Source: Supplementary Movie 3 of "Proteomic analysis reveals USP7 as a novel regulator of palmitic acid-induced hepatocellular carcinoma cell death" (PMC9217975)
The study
The authors expose HepG2 cells, a human hepatocellular carcinoma line, to palmitic acid (PA), a saturated fatty acid, as a model of excess lipid in the liver. They use proteomics, phosphoproteomics, flow cytometry and imaging to ask how the cells respond, including how they pass through the cell cycle.

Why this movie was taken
It is one of a set of live recordings of mitosis with PA or with control vehicle (BSA); this one is PA, 0.5 mM. Cells transiently express H2B-mCherry (red), a histone label that shows the chromosomes; because expression is transient, not every cell need be red. Grey is bright field. Before filming, cells were held in 400 nM nocodazole for 16 h to enrich for prometaphase, then washed and placed in PA medium. Confocal time-lapse, 63x oil lens, 37 °C, 5% CO2, one panel. Frames are about 5 to 6 min apart; the printed clock runs from 0 to about 9 h 29 min. How clock zero relates to PA addition is not stated. Scale bar 25 µm.

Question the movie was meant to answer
What happens over time to the chromosomes and to the cells that carry them when cells enriched in mitosis are kept in PA?

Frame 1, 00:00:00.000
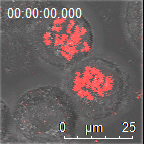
These are HepG2 liver carcinoma cells caught in mitosis, and H2B-mCherry marks the chromosomes of those that took up the plasmid. In mitosis, the spindle's microtubules normally capture each chromosome at its kinetochores and align it on a metaphase plate. Until all are attached, the spindle checkpoint restrains APC/C-Cdc20, which preserves cyclin B and securin and keeps sister chromatids together. Nocodazole depolymerises microtubules, so cells stall in prometaphase. After washout, microtubules usually regrow within minutes, and many cell lines divide within an hour or two. The experiment asks whether cells in palmitic acid can rebuild a working spindle, align, segregate and exit, or whether they stay arrested, slip out undivided, or die.

Both labelled cells now look like prometaphase cells: they are rounded, and their chromatin is condensed into irregular clumps with no smooth nuclear outline and no plate. The upper cell's chromosomes are more scattered, some lying close to the cortex, while its neighbour's are gathered into a looser central mass, possibly further along in capture, though one optical plane cannot settle that. This disorder fits the nocodazole block and cannot yet be credited to palmitic acid. The rounded cell below them lacks the label, so its cycle stage is uncertain. All three have intact outlines and no blebs.

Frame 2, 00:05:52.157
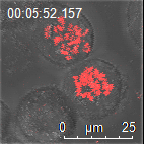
Both labelled cells remain in prometaphase, still rounded, with condensed chromosomes and neither a metaphase plate nor separating sister sets. In the upper cell, the outlying chromosome groups near the cortex on either side stay apart from the rest, so there is no sign yet of the inward gathering that a recovering spindle would produce. Its chromatin now looks more broken up into small clumps, but a slight focus change or weaker signal could explain this, so it is not evidence of chromosome fragmentation.

The neighbour's chromosomes stay grouped, with a small chromatin-free gap now showing within the mass. They may be rearranging around regrowing microtubules, possibly near a spindle pole, but tubulin is unlabelled and the gap could simply be a different optical slice. Persistent condensation suggests that Cdk1-cyclin B activity is still high, probably sustained by the checkpoint. Six minutes is too short to call this a palmitic acid-induced delay.

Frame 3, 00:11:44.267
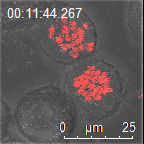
Both labelled cells are still in prometaphase, but their chromosomes are being rearranged. In the upper cell, the central chromosomes lie closer together and the group beside the cortex nearest the neighbour now almost touches them, while two other groups remain apart. The whole cell has shifted slightly, carrying the outliers with it, so this is at most a modest, partial gathering. It could reflect early kinetochore capture by regrowing microtubules, or simply a different optical slice. Its chromatin looks less broken up than before, which weakens any reading of fragmentation.

The neighbour's chromosomes form a more compact mass and its chromatin-free gap has largely closed, so my earlier suggestion of a spindle pole there loses support. Neither cell has a plate or separating sisters, so the checkpoint is probably still unsatisfied. At this time, ordinary recovery from nocodazole would explain the delay as well as palmitic acid.

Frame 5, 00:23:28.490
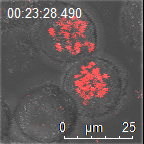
Both labelled cells are still held in prometaphase, and their chromosomes shift about without congressing. In the upper cell, the central chromosomes have loosened over the last two intervals, so gaps now separate the main group from several clumps on the side facing its neighbour, and the outliers near the cortex have not come in. The modest gathering I noted earlier was therefore not sustained and no longer supports early kinetochore capture. Weak or unstable microtubule attachments could explain this, as could drift of loose chromosomes or a changed optical slice.

The neighbour's chromosomes remain clustered, but the mass has a more ragged edge, with clumps projecting from it, and small gaps come and go inside. That suggests its chromosomes are mobile but not yet bi-oriented on a plate. Continued rounding and condensation imply that Cdk1 activity persists, probably under checkpoint control. With no blebbing or chromatin collapse, neither cell is visibly dying, and 23 minutes of clock time still cannot separate palmitic acid from slow nocodazole recovery.

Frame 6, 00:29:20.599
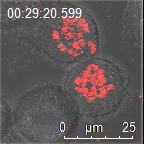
Both labelled cells stay in prometaphase, with their chromosomes moving locally but not settling onto a shared plate. In the upper cell, the chromosome group beside the cortex has lost its near-contact with the central chromosomes, and those have sorted into more distinct clumps with clear cytoplasm between them. The two outlying groups on the opposite side have shifted inward, but by little more than the whole cell moved, so this is not convincing congression. Contact made and then lost fits attachments that are absent or short-lived, though a changed optical slice could look similar.

The neighbour's chromosomes hold together better: several projecting clumps on the side facing the upper cell have merged into a smoother edge, while small gaps persist inside and one arm still juts out. Partial spindle capture could produce this, but the broad mass shows no single alignment axis. Neither cell has begun anaphase, so checkpoint arrest remains the likeliest explanation, without yet implicating palmitic acid.

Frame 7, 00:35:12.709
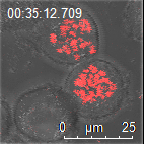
Both labelled cells remain in prometaphase, and their chromosomes spread slightly rather than congress. In the neighbour, the mass has loosened into separate clumps with clefts between them and now fills the space beside the arm that jutted out, making it broader and rounder. The smoother edge I took as possible partial spindle capture did not last, so that reading weakens. Weak or absent kinetochore attachments would let chromosomes wander like this, although a shifted optical slice could also open such gaps.

In the upper cell, one outlier has moved a little outward while another has joined a loose row of clumps. A small clump now stands apart on the side facing the neighbour, and the group at the cortex has not come in. The clear space between its upper and lower chromosomes is irregular and is not anaphase, since no plate preceded it. Persistent condensation and rounding still fit checkpoint arrest, with no visible sign of death.

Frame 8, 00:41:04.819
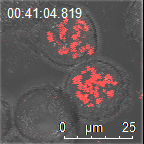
Both labelled cells stay in prometaphase, and the neighbour's chromosomes continue to disperse. Its mass has opened for a second interval running: a chromatin-free space about 3 µm wide now lies on the side facing the upper cell, and clumps on the opposite side stand apart. Two successive steps make loosening more credible than focus change alone, and they argue against a spindle drawing chromosomes to an equator. The space could surround a pole or other organelles, but without labelled tubulin that is a guess, and an earlier gap closed within minutes.

In the upper cell, the clear zone between upper and lower chromosomes has been partly bridged by a central column, while a new cleft splits the upper group. Such shifting gaps confirm that this was not anaphase. Chromosomes beside the cortex have regained near-contact with adjacent clumps, but the opposite outlier remains apart. Weak or short-lived attachments probably keep the checkpoint active; palmitic acid's contribution remains unresolved.

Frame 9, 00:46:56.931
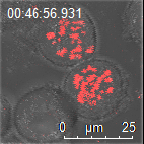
Both labelled cells remain in prometaphase, with their chromosomes regrouping locally but not aligning. In the neighbour, the chromosomes nearest the upper cell have lost their link to the central mass, so the chromatin-free space there now runs as a cleft beneath a detached cap. On the opposite side, clumps that had stood apart have rejoined the mass. The dispersal I described is therefore not a steady trend, and a space that changes shape this quickly gives little support to a spindle pole.

In the upper cell, the column bridging upper and lower chromosomes has broken, and the group at the cortex has again lost its near-contact. Its chromatin now forms more separate islands, and the opposite outlier stays out. Contacts that repeatedly form and fail fit chromosomes without stable bipolar attachment, although changing focus would contribute. The checkpoint probably still holds both cells. Neither blebs nor decondenses its chromatin, and 47 minutes still does not implicate palmitic acid.

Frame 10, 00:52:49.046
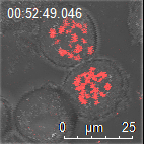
Both labelled cells remain in prometaphase, and the neighbour's chromosomes draw together again without aligning. Its detached cap has rejoined the main mass, closing most of the cleft beneath it, and the outlying clump on the side away from the unlabelled cell has moved inward by about 1 µm. Regrowing microtubules could be pulling chromosomes in, but earlier gatherings in this cell came undone and one optical slice can miss links, so this is not yet congression. Small internal gaps and the broad outline still show no plate.

In the upper cell, the lower chromosome groups have linked into a short chain, and many clumps now lie in a loose, incomplete ring with a few inside it. A ring can form around a developing spindle, but here it is too irregular to infer one. The group at the cortex stays out, so unattached kinetochores probably still sustain the checkpoint. Neither cell shows anaphase or death.

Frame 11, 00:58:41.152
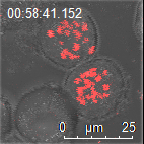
Both labelled cells remain in prometaphase, and the neighbour's regrouping has come undone again. The chromosomes nearest the upper cell have separated once more from the central mass by a narrow cleft, and the arm that joined them has split into two clumps. The gathering at the last time point was therefore not the start of congression. Chromosomes that join and part within about six minutes fit absent or short-lived kinetochore attachments, although a changing optical slice could open and close some of these gaps.

In the upper cell, one clump has come off the lower chain and a central group has shifted toward the upper chromosomes, breaking up the loose ring and weakening any link to a developing spindle. The outlier still hugs the cortex. Both cells stay rounded and condensed without blebbing, so the checkpoint probably still holds. Nearly an hour of clock time without a plate suggests poor recovery, but without the BSA control this cannot be assigned to palmitic acid.

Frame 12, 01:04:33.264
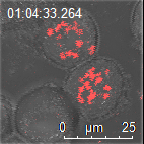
Both labelled cells remain in prometaphase, and the upper cell's chromosomes have cleared from its middle, leaving a chromatin-free zone roughly 5 µm across. An arc of upper chromosomes, a single clump and the lower chain, whose parts have rejoined, surround this zone. The loose ring I described as breaking up has therefore reappeared more clearly. Prometaphase chromosomes can form a ring around a growing spindle, but this one is incomplete and the outlier still hugs the cortex. Two clumps nearby have also vanished or nearly so, suggesting that some chromosomes left the optical slice, so the ring remains only a possible sign of spindle assembly.

The neighbour's chromosomes have separated further: a clump linked to the mass now stands apart beside another, and the remaining chromosomes curve around a small gap. Neither arrangement is a plate or anaphase, so the checkpoint probably still holds. Both cells stay rounded and unblebbed, and palmitic acid's contribution remains unresolved.

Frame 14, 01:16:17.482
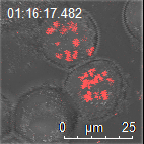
Both labelled cells remain in prometaphase, and the neighbour's chromosomes have sorted into two unequal groups without dividing. The arm that curved around the small gap thinned first and then disappeared from the slice, leaving a broad oblique band nearest the upper cell and a row of three clumps beyond a clear cleft 1 to 3 µm wide. This is unlikely to be anaphase: no plate came before it, the groups are unmatched, and the cell neither elongates nor furrows. The band could be a first sign of alignment on regrowing microtubules, but it is ragged and earlier gatherings here came undone.

In the upper cell, the chromatin-free centre has persisted for about 12 minutes, so it is steadier than the gaps before it and slightly favours a spindle or other organelles occupying that space. Yet the ring is sparse, its lower chain has split into three clumps, and the outlier still hugs the cortex. Unattached kinetochores probably still sustain the checkpoint, and neither cell shows death.

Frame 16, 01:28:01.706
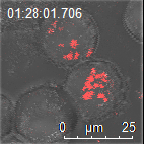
Both labelled cells remain in prometaphase, and the neighbour's two chromosome groups have drawn back together. The broad band has steepened into an irregular column facing the unlabelled cell, with branches projecting toward the far side, and the cleft has narrowed to a slit at one end. Groups that close up again confirm this was not anaphase. The column, about 11 µm long with its lower clumps, could be an early attempt at alignment, but the chromosomes' axis has changed within 12 minutes, so I no longer read the earlier band as a forming plate.

In the upper cell, chromosomes on the side away from the neighbour have faded stepwise, and only faint clumps remain there. They most likely left the optical slice, as the cell's rim has also softened and the remaining chromatin stays condensed. This weakens the ring as evidence for a spindle. The outlier still lies at the cortex, so the checkpoint probably holds, and neither cell blebs.

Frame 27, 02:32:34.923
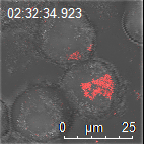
Both labelled cells are gathering their chromosomes together where they lie, still without having formed a plate or divided. The neighbour's column curved into a ring around a clear centre that lasted about 20 minutes, so it was not becoming a plate. The ring then broke into separate clumps, and between 02:20 and 02:32 these merged into one broad mass about 12 µm across. The mass's H2B signal rose by about a fifth as it merged, so bleaching cannot explain the change, although a shifted optical slice could contribute.

In the upper cell, separate clumps merged by about 02:09 into a dimmer, fuzzy patch, while the cortical outlier stayed apart; most of its other chromosomes have left the slice. Coalescence with no plate, anaphase or furrow would fit early mitotic slippage, in which cyclin B1 falls as checkpoint signalling weakens (PMC7098889), and stranded groups can later become micronuclei. It would also fit chromosomes clumping before death, and nothing here reports cyclin B. Both cells stay round and unblebbed, so exit is not established, nor is palmitic acid's role.

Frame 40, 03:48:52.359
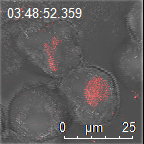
The neighbour has drawn its chromosomes into one smooth body without separating them, as a cell slipping out of mitosis might, although chromatin collapse is not excluded. Its chromatin filled in its internal gaps by about 02:44, then rounded up, and is now a fainter oval about 10 by 11 µm. Falling Cdk1 activity could be letting a nuclear envelope reassemble around it, but the envelope is unlabelled and the body has not expanded since 02:44, so decondensation is not shown. Bleaching probably explains most of the dimming, since a non-dividing nucleus in a companion recording fades almost as fast. No anaphase or furrow appeared, so any nucleus formed probably keeps a duplicated genome. A small separate patch showed between 02:50 and 02:56; a stray chromosome or micronucleus is possible.

The upper cell's chromatin nearly left the slice by 03:07 and then returned as a band by 03:31, so it had not been lost. By 03:25 the cell had become irregular, with a bulge on its free side holding a faint patch traceable to the cortical outlier. It now spreads, and the band is forked and about 12 µm long. Loss of mitotic rounding favours exit with a misshapen nucleus, but a late, imperfect metaphase plate remains possible. The unlabelled cell stays round, and palmitic acid's role is still unresolved.

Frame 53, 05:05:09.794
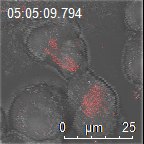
Neither labelled cell has divided, and mitotic slippage now fits both better than a late metaphase. In the upper cell, the forked band never split into sister sets. By about 04:12 its end nearest the neighbour had begun to broaden, and the band then bent into an L. It is now a diffuse lobe joined by a narrow strand to a smaller clump, so the late metaphase plate I left open is unlikely. Chromatin enclosed where scattered chromosomes lay would give a lobed nucleus like this. The faint patch near the free cortex is probably the old cortical outlier, followed through the bulge, so that group has stayed stranded and may become a micronucleus. The cell is indented where the strand runs. That could be a weak, misplaced furrow or just uneven spreading, as the chromatin stays connected.

The neighbour's single oval body has persisted, slightly longer (about 12 µm) and fainter, while its cell elongates. Loss of rounding suggests interphase re-entry, but the chromatin has not enlarged lastingly and is smaller than a non-dividing HepG2 nucleus in a companion recording, about 14 to 16 µm across. Decondensation is therefore unproven, and bleaching also dims H2B. The unlabelled cell stays round. Palmitic acid's role remains unresolved.

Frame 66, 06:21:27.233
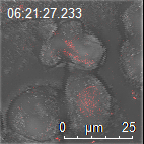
The upper cell is contorting its cortex without dividing, and its chromatin now appears as thin strands. Its indentation deepened mainly between about 05:16 and 05:40, leaving rounded lobes on either side, so uneven spreading alone no longer explains it well. Actomyosin could be contracting locally, as in a failed, misplaced furrow, but most chromatin lies in one lobe and no matched sets separate. The broad chromatin lobe thinned into a forked band about 13 µm long, curving around a smooth, clear region. A vacuole or swollen cytoplasm may be displacing a misshapen nucleus, although a changed slice could also narrow it; whether lipid is involved is a guess. Large bulges could also precede death, although the chromatin has not collapsed into compact balls.

The neighbour keeps a single oval chromatin body of about 8 by 11 µm, consistent with undivided exit. Its H2B signal roughly halved between 05:05 and 05:52 as cell outlines also softened, so focus drift probably contributes and the dimming is weak evidence for further decondensation. The unlabelled cell remains round.

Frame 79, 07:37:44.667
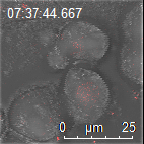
The upper cell is relaxing part of its contorted cortex, while a deep crease sets apart a lobe on its far side, and it still does not divide. By about 07:02 the notch between its upper and larger side lobes had filled out, leaving one smooth, rounded body joined to a smaller lobe by the indentation nearer the neighbour. Since about 06:33 another rounded body, some 7 µm across, has lain beyond the crease. It could be a bleb pinching off, but one plane cannot show whether a connection remains. Reversible contractility would explain the smoothing, whereas a lobe cutting off keeps cell damage or death open. Neither lobe shows a clear chromatin mass, so this does not look like cytokinesis partitioning two genomes.

The upper cell's forked chromatin band thinned but kept its shape until about 07:26, then shrank within 12 minutes to a faint patch about 4 µm across. The neighbour's H2B had brightened again from 06:15 to 07:02 and then also faded, so drift in and out of the slice is likelier than sudden chromatin loss.

The neighbour keeps one chromatin body while its cell contracts to a compact oval of about 16 by 19 µm, from about 19 by 25 µm at 05:05, and a gap opens between the two cells. Reduced spreading, weaker adhesion or cell shrinkage could do this. Undivided exit remains the best reading of the chromosomes; the cells' health and palmitic acid's role stay open.

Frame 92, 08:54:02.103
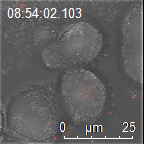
The upper cell keeps relaxing its contorted cortex on the side nearer the neighbour, where its small lobe is being drawn back into the main body rather than pinched off. Between about 07:49 and 08:30 the indentation there filled out, leaving a broad cytoplasmic bridge, and the shape then held. That indentation was therefore reversible, which fits a local actomyosin contraction that has eased and argues further against cytokinesis. The rounded body beyond the crease does not rejoin, so it may be a bleb or cytoplasmic fragment. A small spot at the crease, seen in the H2B channel, could be compacted chromatin or an autofluorescent speck like those outside the cells. The main body is also more compact and rounder, but whether that reflects lower adhesion or altered tension is a guess.

The upper cell's chromatin partly reappeared at 07:49, then faded to sparse traces by about 08:13. That return supports drift out of the slice for the earlier drop. The neighbour's signal also dims to a sparse patch, roughly halving within an hour, which is faster than a non-dividing nucleus bleaches late in a companion recording. Its chromatin may have moved out of focus as the cell rounded, or H2B may truly be falling. No cluster of condensed fragments appears, but so little signal cannot exclude chromatin breakdown. Undivided exit remains likely; survival and palmitic acid's role are unresolved. The unlabelled cell stays round.

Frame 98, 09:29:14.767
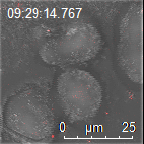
Both labelled cells end the recording undivided, with little change over the last 35 minutes. The upper cell keeps its main body joined to the small lobe by a broad cytoplasmic bridge. Beyond the crease on its far side, the other rounded body remains apart, so the cell may have shed or be shedding cytoplasm. Its cortex has otherwise settled, with no renewed furrowing. The small shift at the end is shared by all the cells, so it is not migration.

The neighbour holds its compact oval shape and a sparse central H2B patch. The upper cell shows scattered flickering traces and the small spot at the crease. In other carcinoma cells arrested for 16 hours by a microtubule poison, slippage usually gave fragmented, decondensed nuclei, while death gave many small condensed pieces (PMC2834648). Neither pattern is clear here: the upper cell's lobed chromatin and stranded group came nearer the first, and the present signal is too weak to exclude the second. Outlines without widespread blebbing argue against late apoptotic break-up.

Across 9.5 hours, neither cell formed a convincing plate or entered anaphase. Prolonged arrest followed by slippage, probably leaving duplicated genomes, fits best, with later death possible. In a BSA recording a labelled cell goes from plate to anaphase by 27 minutes of its clock, but that cell began already aligned, so it is not matched and these two cells cannot show that palmitic acid caused the failure.

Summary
In mitosis, spindle microtubules align chromosomes, and the checkpoint restrains APC/C-Cdc20 until all kinetochores attach. If attachment fails, checkpoint signalling can weaken, cyclin B1 falls, and cells slip out undivided (PMC7098889).

From 00:00 to about 01:28, both H2B-labelled HepG2 cells stayed rounded with condensed, unaligned chromosomes. Groups joined and parted within minutes, and in the upper cell a chromosome-poor centre about 5 µm wide opened around 01:04 and lasted at least 12 minutes. Between about 02:09 and 02:32, clumps merged into smoother masses. By 03:48 the neighbour held one oval chromatin body, while the upper cell had lost its roundness and held a forked band; one group of its chromosomes stayed stranded near the cortex. This suggests mitotic slippage, but the neighbour's chromatin never expanded lastingly, so decondensation is unproven. The upper cell's cortex indented deeply around 05:16–05:40, then partly relaxed by 08:30, without cytokinesis, while a rounded body about 7 µm across became set apart on its far side. The neighbour contracted to about 16 by 19 µm by 07:37. At 09:29 both cells were undivided, with little H2B signal left. Their duplicated genomes probably remained together, but neither DNA content nor envelope reassembly was measured.

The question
The movie answers this partly. It shows fairly clearly that neither labelled cell divided: chromosomes stayed unaligned at 00:00, 00:35 and 01:04, and no matched sister sets or completed furrow appeared afterwards. The 03:48 frame best supports undivided exit, with one smooth chromatin mass in the neighbour and an unrounded upper cell. Still, the upper band could be a poor plate seen edge-on, and the neighbour's oval a plate seen face-on or collapsed chromatin, though its long persistence makes a plate less likely. Final fate is unclear. Bleaching explains much of the earlier fading, and a focus shift probably part of the drop near 05:40, but after 07:02 H2B falls faster than a non-dividing nucleus bleached in a companion recording, so chromatin loss or breakdown cannot be excluded. A BSA recording shows a cell reach anaphase by 27 minutes, but from an already formed plate; under palmitic acid, another recorded cell did divide, with uncongressed chromosomes. Two cells, one optical plane and no matched control cannot separate palmitic acid from poor nocodazole recovery.

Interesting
First, the chromosomes kept rearranging without congressing (00:00–01:28). They may make short-lived attachments, or simply drift without a spindle. I am confident they did not align, but not why. Tubulin and kinetochore labels, z-stacks and a matched BSA washout would distinguish these.

Second, the upper cell's indentation formed and eased over about three hours, while the body beyond its far crease never rejoined. The first could be ectopic actomyosin contraction after a failed exit, the second a bleb or shed fragment. The shape changes are clear; the mechanisms are guesses. Imaging active RhoA, anillin, myosin II and the membrane in three dimensions, with acute myosin inhibition, would test them.

Third, both labelled cells end more compact, with a gap between them, having lost most H2B signal. They might be re-entering interphase with low adhesion, filling with lipid, or dying without obvious fragmentation. In other work, cells arrested by antimitotic drugs accumulate lipid droplets that persist through slippage (PMC6258763), so lipid filling is plausible even apart from palmitic acid. I am unsure which applies. A membrane-impermeant DNA dye, a caspase reporter, a lipid-droplet dye and a cyclin B1 or FUCCI reporter would separate these outcomes.

